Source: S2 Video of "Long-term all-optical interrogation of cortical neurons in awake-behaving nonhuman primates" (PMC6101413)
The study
The authors combine optogenetic stimulation with two-photon calcium imaging in the primary visual cortex (V1) of awake, head-fixed rhesus macaques. AAVs deliver C1V1-ts-EYFP, a red-shifted light-activated channel, and a GCaMP calcium indicator to V1 neurons. The cortex is viewed through an implanted glass window.

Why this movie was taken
It records a V1 population during wide-field single-photon stimulation with a 532-nm laser (spot about 1 mm²). It is a single greyscale panel; GCaMP fluorescence gets brighter when calcium rises. The laser is powered down while the scan crosses the central 75% of the field, to keep stimulation light out of the image. The indicator version (GCaMP6s is likely), depth, laser power and pulse times are not given for this movie. The dark, speckled frames suggest a baseline-subtracted signal, but this is not stated. The printed clock runs from 0 to 74 s over 300 frames, about 0.25 s per frame. Scale bar 100 µm.

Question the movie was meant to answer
Does the calcium signal of the imaged neurons change during the laser stimulation sequence, and if so where, when and how consistently?

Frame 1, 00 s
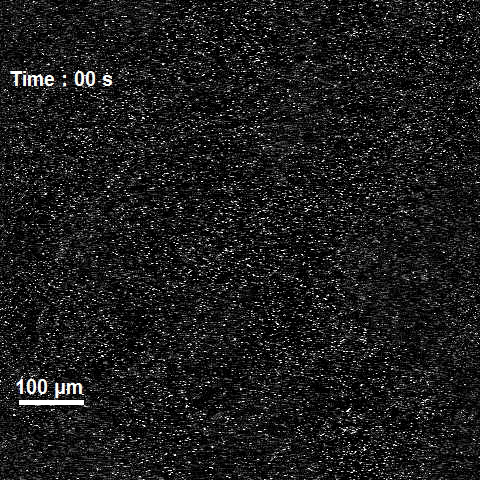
The population here is a patch of macaque V1 about 0.7 mm across, in which virus-transduced neurons can carry C1V1, GCaMP or both. C1V1 is a light-gated cation channel: 532-nm light should open it, letting positive ions in and depolarizing the membrane. If a neuron reaches threshold, its spikes open voltage-gated calcium channels, and the calcium that enters the soma binds GCaMP and raises its fluorescence. GCaMP therefore reports spiking indirectly, and if this is GCaMP6s, the signal should outlast the spikes by a second or more. The laser spot is broad enough to cover most of the field, so the experiment asks which neurons respond and whether the same ones do so each time. A responding cell need not express C1V1 itself, because excited neighbours can drive it through synapses, while recruited inhibitory neurons could hold others back.

At 0 s the population shows no detectable coordinated calcium rise: fine speckle fills the field, and no soma-sized bright spots stand out, even in the close-up. The speckle is probably detector noise left after baseline subtraction, so resting neurons would be invisible here. This looks like a resting state, but it cannot exclude sparse spiking, nor show which cells express either protein.

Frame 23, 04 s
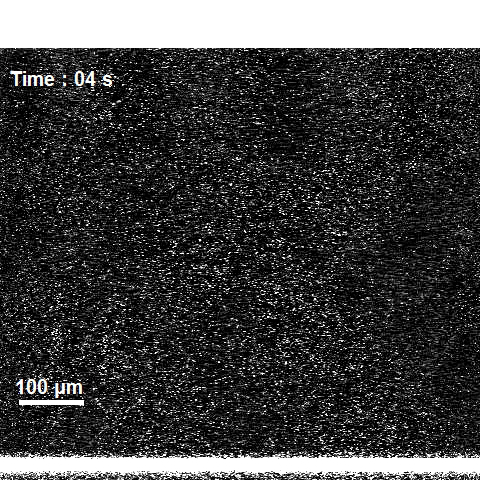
The stimulation has just begun: the 532-nm laser is now reaching the cortex, and the V1 population is at the very start of its calcium response. The saturated bands at the two ends of the scan are laser light reaching the detector, not neuronal activity; they mark when the light was on, and they first appear one frame earlier. C1V1 should open within milliseconds, and spikes could follow within tens of milliseconds. Calcium entry and its binding to GCaMP are slower, and with GCaMP6s the signal would probably take a few hundred milliseconds to peak. That fits what the cells show: a soma toward the lower left has reached a little under half of its coming brightness while still looking like loose speckle, and the centre of the field is slightly brighter than at rest. Most other somata are still indistinct.

Before the light, one compact, soma-sized spot left of centre brightened abruptly, faded over about 1.5 s and was gone soon after the clock reached 2 s. With no laser light present, this was probably a spontaneous burst in a single neuron. The unstimulated population was otherwise without detectable activity.

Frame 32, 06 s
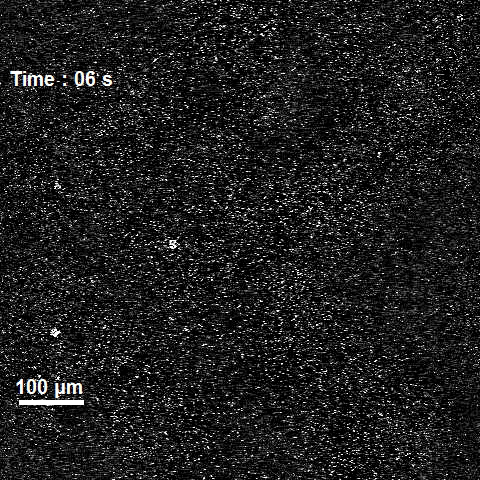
The stimulated V1 population has answered with a sparse calcium response. Within about half a second of the light appearing, the lower-left neuron is already bright, while the one left of centre starts faint and builds over the next half-second; a weaker cell sits at upper left. Right of centre, at least one dimmer soma rises over the same interval. Much of the field still shows no resolvable somatic response, probably because few cells both express GCaMP in this plane and are driven hard enough to clear the noise.

The light bands last about 1.7 s, yet the three brightest somata remain visible roughly a second after they vanish. That argues against laser leakage and fits GCaMP holding calcium as it is slowly cleared, although continued firing is possible. Direct C1V1 drive and synaptic recruitment both fit this timing.

A diffuse brightening across the centre grows throughout the pulse and falls to half about three-quarters of a second after it. Leaked light should appear at full strength at once and stop with the laser, so this haze is probably mostly calcium in neuropil or out-of-focus cells. One pulse cannot show consistency.

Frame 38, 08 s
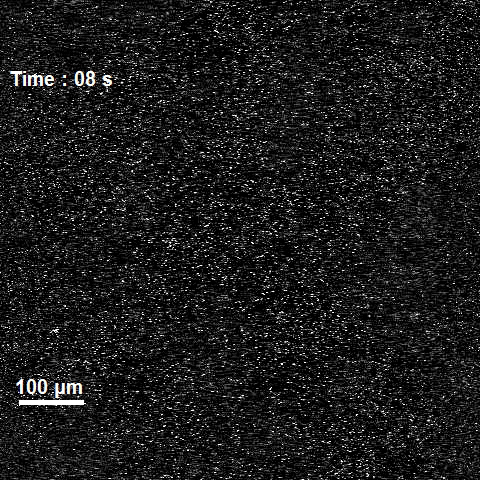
The driven neurons are returning towards baseline: with the light off, probably few or no evoked spikes remain, and calcium is leaving the somata faster than it enters. All three fade over about 1.5 s by frame count (the printed clock advances in 2-s steps). The weak upper-left cell sinks into the speckle first, while the lower-left cell and the one left of centre dim more gradually and leave only faint traces by the end.

Pumps and exchangers normally export calcium or return it to internal stores, and GCaMP dims as it releases its calcium. A visible tail of roughly 2.5 s after the light is compatible with GCaMP6s, so it does not require sustained network firing, though some continued spiking could lengthen it. The upper-left cell need not clear calcium faster: starting weaker, it would reach the noise floor sooner.

No new soma appears, so there is no visible rebound or spreading activity. Suppression below baseline would probably be hidden here.

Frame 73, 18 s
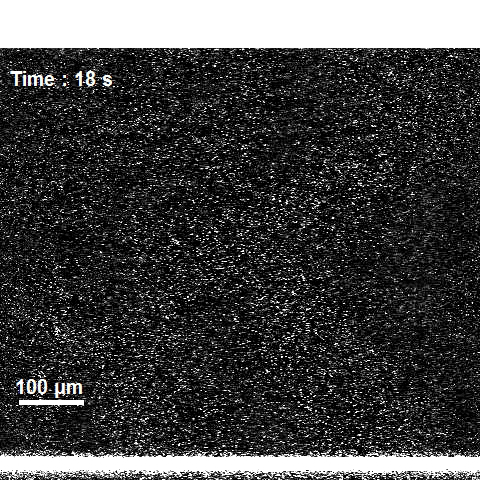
The V1 population has come back to rest and is now being stimulated a second time. After 8 s the last traces in the lower-left neuron and the one left of centre sink into the speckle, reaching the noise level by about 10 s. No soma stands out again before the light returns, so the first response did not leave visible lasting or reverberating activity, although sparse firing could be missed. Calcium in the driven cells has probably been cleared and GCaMP largely unloaded, making this a fair test of repeatability.

The laser came back about 12.4 s after the first onset, and C1V1 should be open and depolarizing its cells. The lower-left neuron is already responding: speckle is clustered at its soma at about 40% of the brightness it reached before, well above chance for the field. The cell left of centre may be starting too, but is closer to noise. The central field is also diffusely brighter, as during the growth of the haze in the first pulse, so neuropil calcium is probably rising again.

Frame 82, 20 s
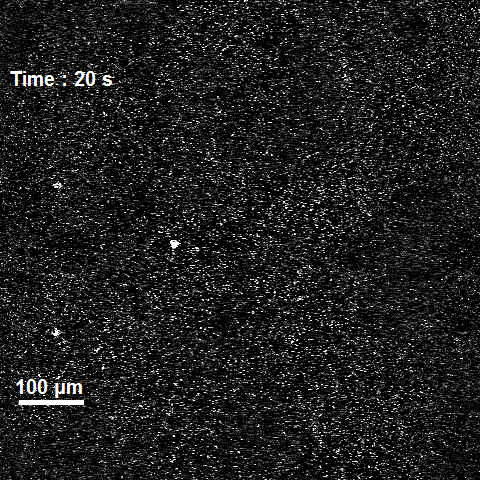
The second pulse recruits the same three neurons in the same order, so their responses are reproducible and linked to the light rather than chance transients. The lower-left cell is bright within one frame, while the cell left of centre starts faint and brightens over the next half-second; the upper-left cell again stays weaker. The lead of the lower-left cell may reflect stronger C1V1 drive or more GCaMP; being scanned later in each frame adds less than 0.1 s.

Weaker soma-sized spots also emerge right of centre, rise roughly in step with the cell left of centre, outlast the light and fade within about a second. They had brightened during the first pulse as well, so they too look light-driven, with signals about half those of the brightest cells. That could mean fewer spikes, less GCaMP or a soma partly out of focus.

The central haze again builds through the pulse and drops to half in roughly three-quarters of a second afterwards, favouring calcium in neuropil or out-of-focus cells over laser leakage. The three somata remain visible as calcium clears, the cell left of centre brightest.

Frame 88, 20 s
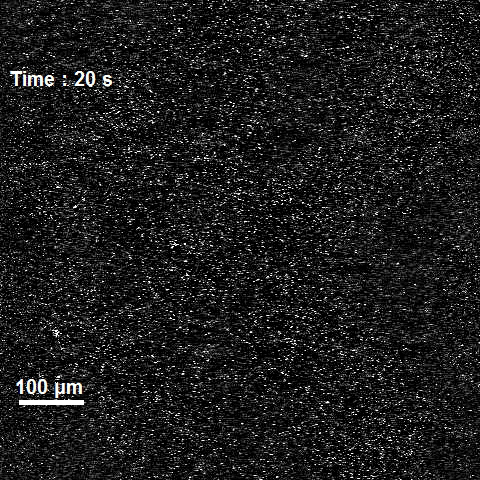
The three driven neurons are clearing their second calcium load, and they do so more slowly than after the first pulse. With the light off and probably few evoked spikes left, extrusion and reuptake outpace entry and GCaMP unloads. All three now take about 2.2–2.5 s after the light to fall to half of their peak, against about 1.7 s the first time, although the pulse was equally long and the peaks similar. Because the cells slow down together, a shared cause is likely, perhaps some continued firing in the network, though display saturation makes the exact half-times uncertain.

Over about 1.5 s the cell left of centre falls from brightest to a faint cluster, declining steadily. The upper-left cell drops into the speckle before the other two, as expected from its smaller signal. The lower-left cell remains faintly visible at the end, slightly ahead of the cell left of centre, but the difference is close to noise.

A faint spot about 35 µm beside the cell left of centre vanishes within about three-quarters of a second, perhaps a weakly driven neighbour or process. No new soma lights up, so there is still no visible rebound or spread.

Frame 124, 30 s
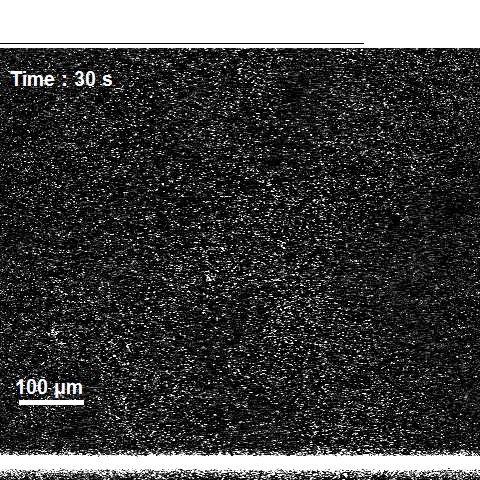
The stimulated V1 population clears its second calcium load and rests for several seconds, then a single neuron fires before the third pulse arrives. The last traces of the lower-left cell and the one left of centre fade during 22 s, and no clear soma stands out until about 28 s. Then a compact spot left of centre brightens abruptly with no light bands present. It lies about 75 µm from the driven cell left of centre, so it is a different neuron, and it sits at the position of the transient seen before the first pulse, so that neuron has probably fired again. The burst is spontaneous or driven by ongoing synaptic input.

The returning bands place the third pulse roughly 12.5 s after the second. The early spot is still visible but dimmer, as expected if GCaMP is unloading, so its signal here should not be counted as laser-evoked. The lower-left cell, by contrast, is reappearing with the light at nearly half its usual brightness, its third onset. The central haze is growing again as well.

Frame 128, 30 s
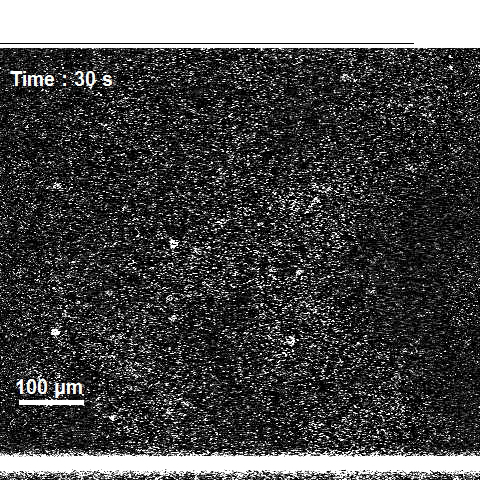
The third pulse recruits the same three neurons again, so their response has now followed the light on all three trials. The lower-left cell again leads, already distinct a quarter-second after its faint onset. The cell left of centre then emerges and strengthens, with one brief dip no larger than frame noise, and the upper-left cell rises more weakly.

The neuron that fired before the pulse, about 75 µm away, sinks into the speckle while the driven cell left of centre brightens. It therefore gains nothing visible from the light, although it plainly carries GCaMP, and the driven cell's response is not contaminated by it.

Weaker somata join too, mainly right of centre. The upper one rises alongside the cell left of centre; the middle and lower ones look clear only by the end of this roughly one-second stretch. Small signals need longer to clear the noise, so their apparent lag need not mean delayed recruitment. Similar cells outlasted the first two pulses, so leakage is an unlikely source.

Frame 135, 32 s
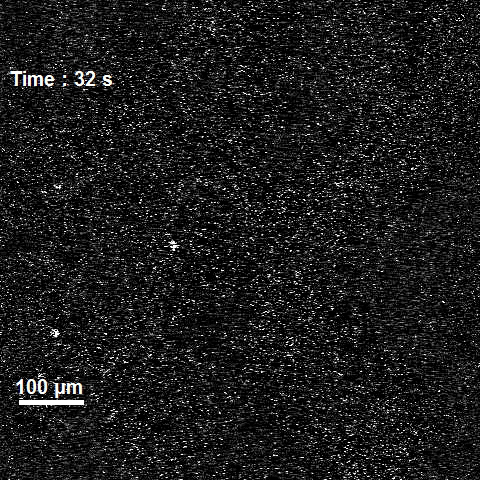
The V1 population passes from excitation to calcium clearance for the third time, and the weakly driven neurons drop out first. As the light ends, a cell right of centre briefly rivals the upper-left cell. It is distinct for about half a second after the laser bands vanish and lost soon after. Other dim somata also outlast the light briefly, so leakage cannot explain them. The upper right-of-centre cell falls to half in about three-quarters of a second, whereas the upper-left cell, not much brighter, takes about twice as long. Its early loss is therefore not just a matter of starting amplitude; it may fire fewer late spikes or clear calcium faster.

The three main neurons again hold their signal longest, and all remain visible more than a second after the light, the upper-left cell most weakly. The central haze falls to half within about three-quarters of a second, as before, supporting neuropil or out-of-focus calcium.

The spontaneously active neighbour is now dimmer than before its burst, and darker than the tissue around it. Inhibition recruited by the pulse could do this, but so could the simple end of its own activity. No new soma lights up after the pulse.

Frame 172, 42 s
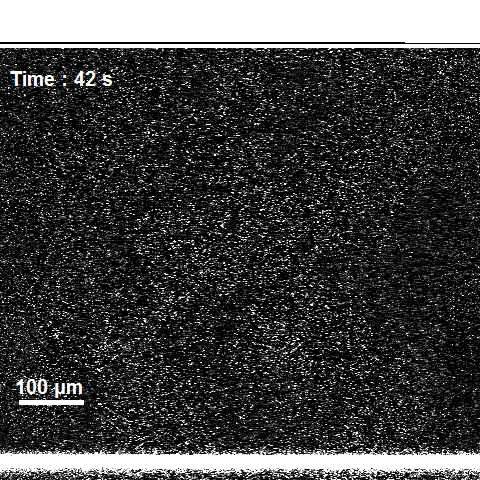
The V1 population clears its third calcium load, returns to spontaneous activity in one or two cells, and now receives a fourth pulse about 12 s after the third. The lower-left cell and the cell left of centre are still visible as the clock turns to 34 s, then fade to bare traces and reach the noise by about 36 s. With no laser bands present, a different soma brightens abruptly at about 36 s, is weaker by the end of 38 s and gone by 40 s. It lies about 75 µm from the driven cell left of centre, at the position of the cell active before the third pulse, so it is probably the same neuron.

That cell clearly carries GCaMP, yet it has not visibly followed the light. It may lack enough C1V1 or receive inhibition, and its transients probably reflect ongoing cortical input. Being visible for some 3 s suggests prolonged or repeated spiking rather than one brief burst. A faint spot in the upper-right corner brightens around 38 s and may be another spontaneously active cell.

As the light returns, the central haze reappears and the lower-left soma is already at about 40% of its usual brightness: its fourth onset. The other driven cells are not yet distinct.

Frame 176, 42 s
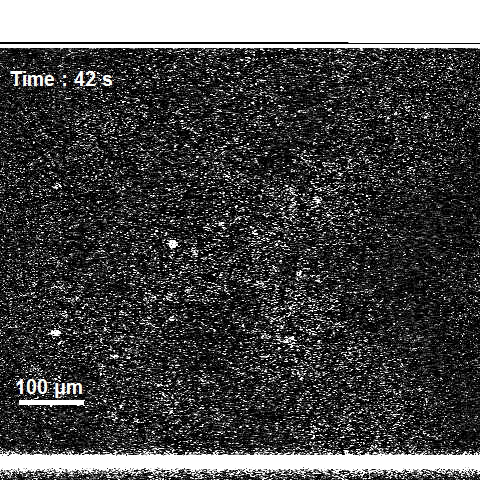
The fourth pulse drives the same three neurons, so they have now followed the light on every trial. The lower-left cell is fully bright a quarter-second after the pulse's faint beginning; the cell left of centre is half-way there and strengthens over the next half-second, while the upper-left cell stays weaker. The two brightest cells show no waning, so any C1V1 desensitization or fatigue in them probably recovers within the roughly 12-s gaps, though saturated pixels could hide modest decline. The upper-left cell is about a fifth dimmer than in the first two pulses, close to noise but worth following.

The weaker cells right of centre respond again. The upper and middle ones rise in step with the cell left of centre; the lower one is clearest only by the end, as in the third pulse. Since small signals cross the noise late, the movie does not show that these cells are recruited later. A faint spot about 35 µm from the cell left of centre also emerges, matching the one seen after the second pulse, so it is probably a real, weakly driven neighbour or process. The central haze grows steadily through the pulse, as neuropil calcium would.

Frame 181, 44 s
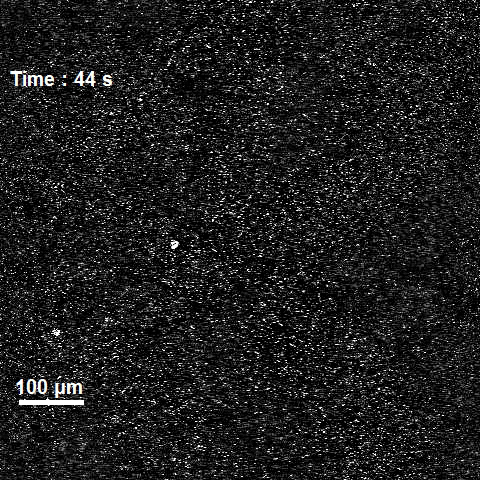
The V1 population is clearing its fourth calcium load, and the neurons that responded weakly are again the first to drop out. Right of centre, the upper cell is lost within about a second of the light ending, while the middle one stays visible for roughly as long or slightly longer; both outlast the laser long enough to rule out leakage as their source. The upper cell began about as bright as the upper-left cell yet fell to half in about 1 s, against 1.5 s. A smaller calcium load alone does not explain that, so briefer firing or faster clearance is probable, with some contribution from the fast-fading haze around it. The haze itself again drops to half in about three-quarters of a second.

Among the main three, the upper-left cell is nearly lost by the end, and the lower-left cell has dimmed slightly while the cell left of centre stays distinctly bright. The difference between these two is modest: both keep most of their peak signal here, so neither can be said to clear calcium faster. No new soma lights up.

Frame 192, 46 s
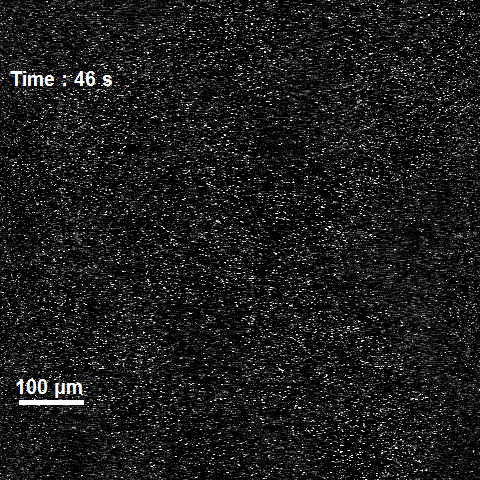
The two neurons still holding calcium complete their recovery, and the V1 population returns to rest for the fourth time. The cell left of centre stays distinct for about a second, then breaks up into a few bright pixels and leaves only a bare trace before vanishing after roughly 2.5 s by frame count. The lower-left cell fades over much the same course: it becomes hard to see after about a second, but a weak signal persists at its soma nearly as long.

Neither soma clearly re-brightens, so the decline looks like continuing calcium extrusion and reuptake, with GCaMP unloading, rather than a fresh burst. Both take about 2.5–3 s after the light to fall to half, so the two cells appear to handle their calcium loads similarly, although display saturation hides their true peaks. A few late spikes could still be buried in the noise.

No other soma lights up, and the spontaneously active neighbour is silent so far. There is again no visible rebound or self-sustaining activity, though sparse firing would escape detection.

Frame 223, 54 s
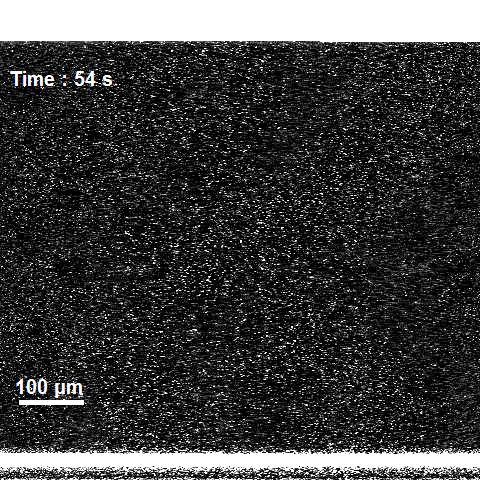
The V1 population rests for several seconds, then receives a fifth light pulse roughly 13 s after the fourth. Between pulses none of the driven neurons stands out from the speckle. Their calcium has therefore probably returned close to baseline, and four rounds of stimulation have left no visible lasting activity.

The spontaneously active neighbour also stays silent. It was active before the first, third and fourth pulses, so its absence now fits irregular ongoing cortical input better than activity tied to the pulse rhythm. A transient lasting 3 s, like its last one, should have been seen, but a very brief one or a few isolated spikes could have been missed.

The laser bands have returned and C1V1 should be opening, yet no clear somatic response has appeared, not even in the lower-left cell that usually leads. That fits the lag of calcium entry and GCaMP binding seen at earlier onsets. The centre is slightly brighter, probably the first of the neuropil calcium that builds up during each pulse.

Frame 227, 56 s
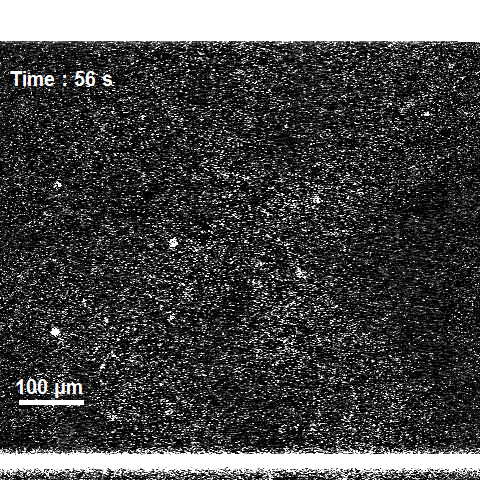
The fifth pulse drives the same three neurons in nearly the same sequence, so they have now responded on five of five trials. The lower-left cell leads again, a faint cluster that becomes distinct within about half a second. The cell left of centre is still loose speckle when the lower-left cell stands out, then condenses into a bright soma a quarter-second later. The upper-left cell follows weakly. This stable order fits fixed differences between cells in C1V1 drive, GCaMP level or synaptic input. The two brightest cells show no fatigue, but the upper-left cell is now roughly a third below its first response. Since its neighbours hold steady, that looks like a change in this cell, such as weaker drive or opsin desensitization, rather than bleaching or loss of focus across the field.

The weaker neurons right of centre are recruited again. The upper one starts as early as the cell left of centre, while the middle one becomes clear only near the end, consistent with its smaller signal. The faint spot 35 µm from the cell left of centre is weakly present once more. The central haze builds steadily, as it did in each earlier pulse.

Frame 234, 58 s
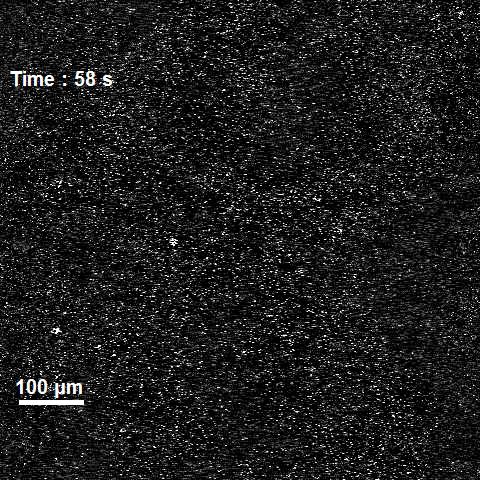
The V1 population is clearing its fifth calcium load, repeating the earlier pattern of weak responders dropping out first. Right of centre, the upper weak cell is lost about a second after the light ends, while the middle one lasts slightly longer, the same order as after the fourth pulse. The lower weak cell shows only in the first half-second. A fainter spot about 150 µm beyond the upper cell also outlasts the light briefly, perhaps another driven neuron near the detection limit.

Among the main three, the upper-left cell sinks into the speckle first. The cell left of centre and the lower-left cell stay bright for nearly a second, then dim together, still holding roughly half of their signal at the end. Neither clearly outlasts the other, so they seem to clear calcium at similar rates, with half-times of about 2–2.5 s after the light.

The central haze again falls to half in about three-quarters of a second, then mostly disappears, as neuropil or out-of-focus calcium would. There is no visible rebound.

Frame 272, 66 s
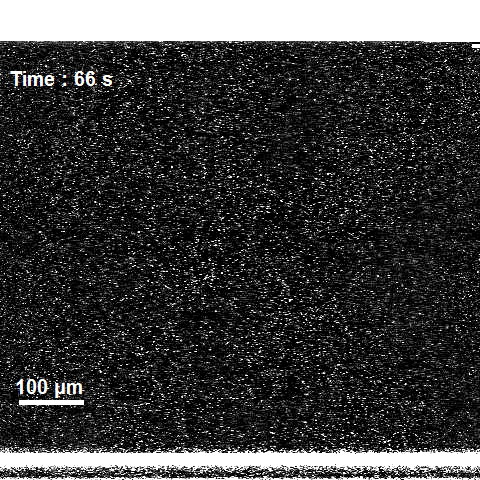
The V1 population finishes clearing its fifth calcium load, rests for several seconds, and now receives a sixth light pulse about 12 s after the fifth. The cell left of centre leaves at most a bare trace late in 58 s. By 60 s none of the three driven somata stands out, so their GCaMP has probably unloaded close to baseline. Five rounds of stimulation have again left no visible lasting activity.

No convincing activity occurs without laser light. A small spot in the upper-right corner is visible late in 58 s and again just before the pulse, but this spot has stood slightly above its surroundings throughout the rest periods and is no brighter now. Apart from its rise near 38 s, it could simply be a constantly fluorescent structure showing through the noise. The laser band covers that corner during stimulation, hiding any light response there. The previously active neighbour of the cell left of centre stays silent.

C1V1 should now be opening, but no clear somatic response has appeared, as expected from the calcium and GCaMP lag.

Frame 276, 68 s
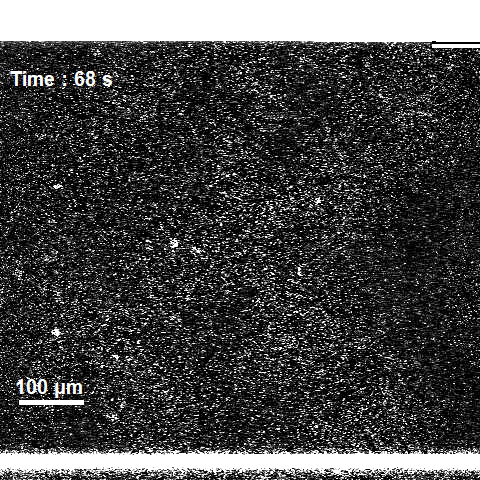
The sixth pulse recruits the same three V1 neurons again, so each has responded on six of six trials. The lower-left cell is distinct about half a second after the first laser-on frame. The cell left of centre brightens abruptly a quarter-second later, and the weak upper-left cell appears only by about one second. This repeated order again fits stable differences in C1V1 drive, synaptic input or GCaMP level. The two brightest cells show no fatigue, while the upper-left cell remains about a third below its early responses.

The cells right of centre take part again. The middle one is already rising half a second after light onset, before the cell left of centre brightens, and it keeps its signal, so weak responders are not necessarily late ones; the upper one follows within another quarter-second. The faint partner about 35 µm from the cell left of centre stands out in the last frame, at a strength similar to earlier pulses. It could be a separately driven neighbour or a process of that cell. A tiny spot about 100 µm from the lower-left cell may be another marginal responder. The central haze has strengthened steadily, as neuropil calcium would.

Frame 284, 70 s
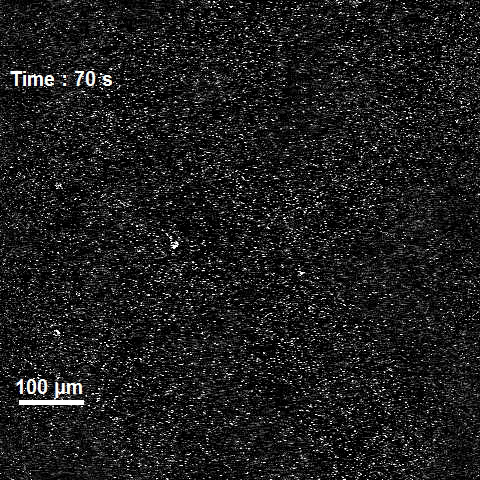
The V1 population is clearing its sixth calcium load, again with the weak responders dropping out before the strongly driven neurons. The upper cell right of centre is bright just after the light ends, falls to half in about a second and is then lost; the partner 35 µm from the cell left of centre fades sooner. Both outlast the laser, so leakage cannot explain them. The middle cell right of centre leaves a small, flickering trace for more than a second. Its outlasting the upper cell repeats the fourth and fifth trials although it is the dimmer of the two, so it probably clears calcium more slowly or fires later.

All three main neurons remain detectable at the end: the cell left of centre is most distinct, the lower-left cell has shrunk to a small spot, and the upper-left cell is faint. This time the upper-left cell did not clearly vanish first: though its peak was low, it still holds over half of it, so its usual early loss depends mainly on how far its small signal sits above noise. The central haze again falls to half in about three-quarters of a second, and no new soma shows a sustained response.

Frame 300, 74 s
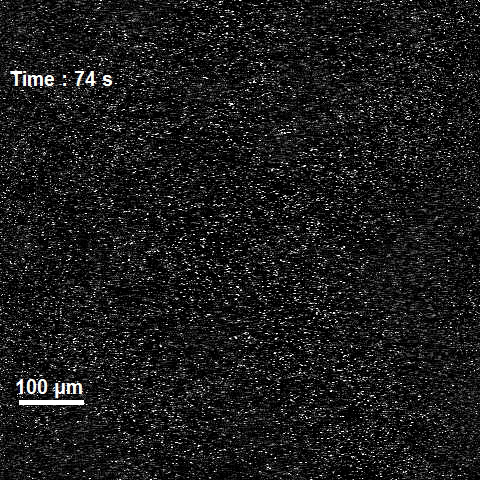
The driven V1 neurons clear their sixth calcium load, and then the spontaneously active neuron fires again without laser light. The upper-left cell and the middle cell right of centre are lost within about three-quarters of a second. The lower-left cell lasts about a second, and the cell left of centre dims to a weak trace that flickers on into 72 s.

Near the end of 72 s, a compact soma brightens about 75 µm from the cell left of centre, then fades to a faint trace within about three-quarters of a second and is gone by the end of the recording. Its position matches the neighbour active before the first, third and fourth pulses, so it is probably the same neuron. Its variable delay after pulses, its silence after the fifth, and a first burst before any stimulation favour ongoing cortical input over rebound.

The recording thus ends near baseline: three neurons followed all six pulses, one of them with a shrinking response; the weaker cells right of centre also responded each time, with smaller signals that were easily missed; and this neighbour, though visibly carrying GCaMP, showed no consistent light-locked rise.

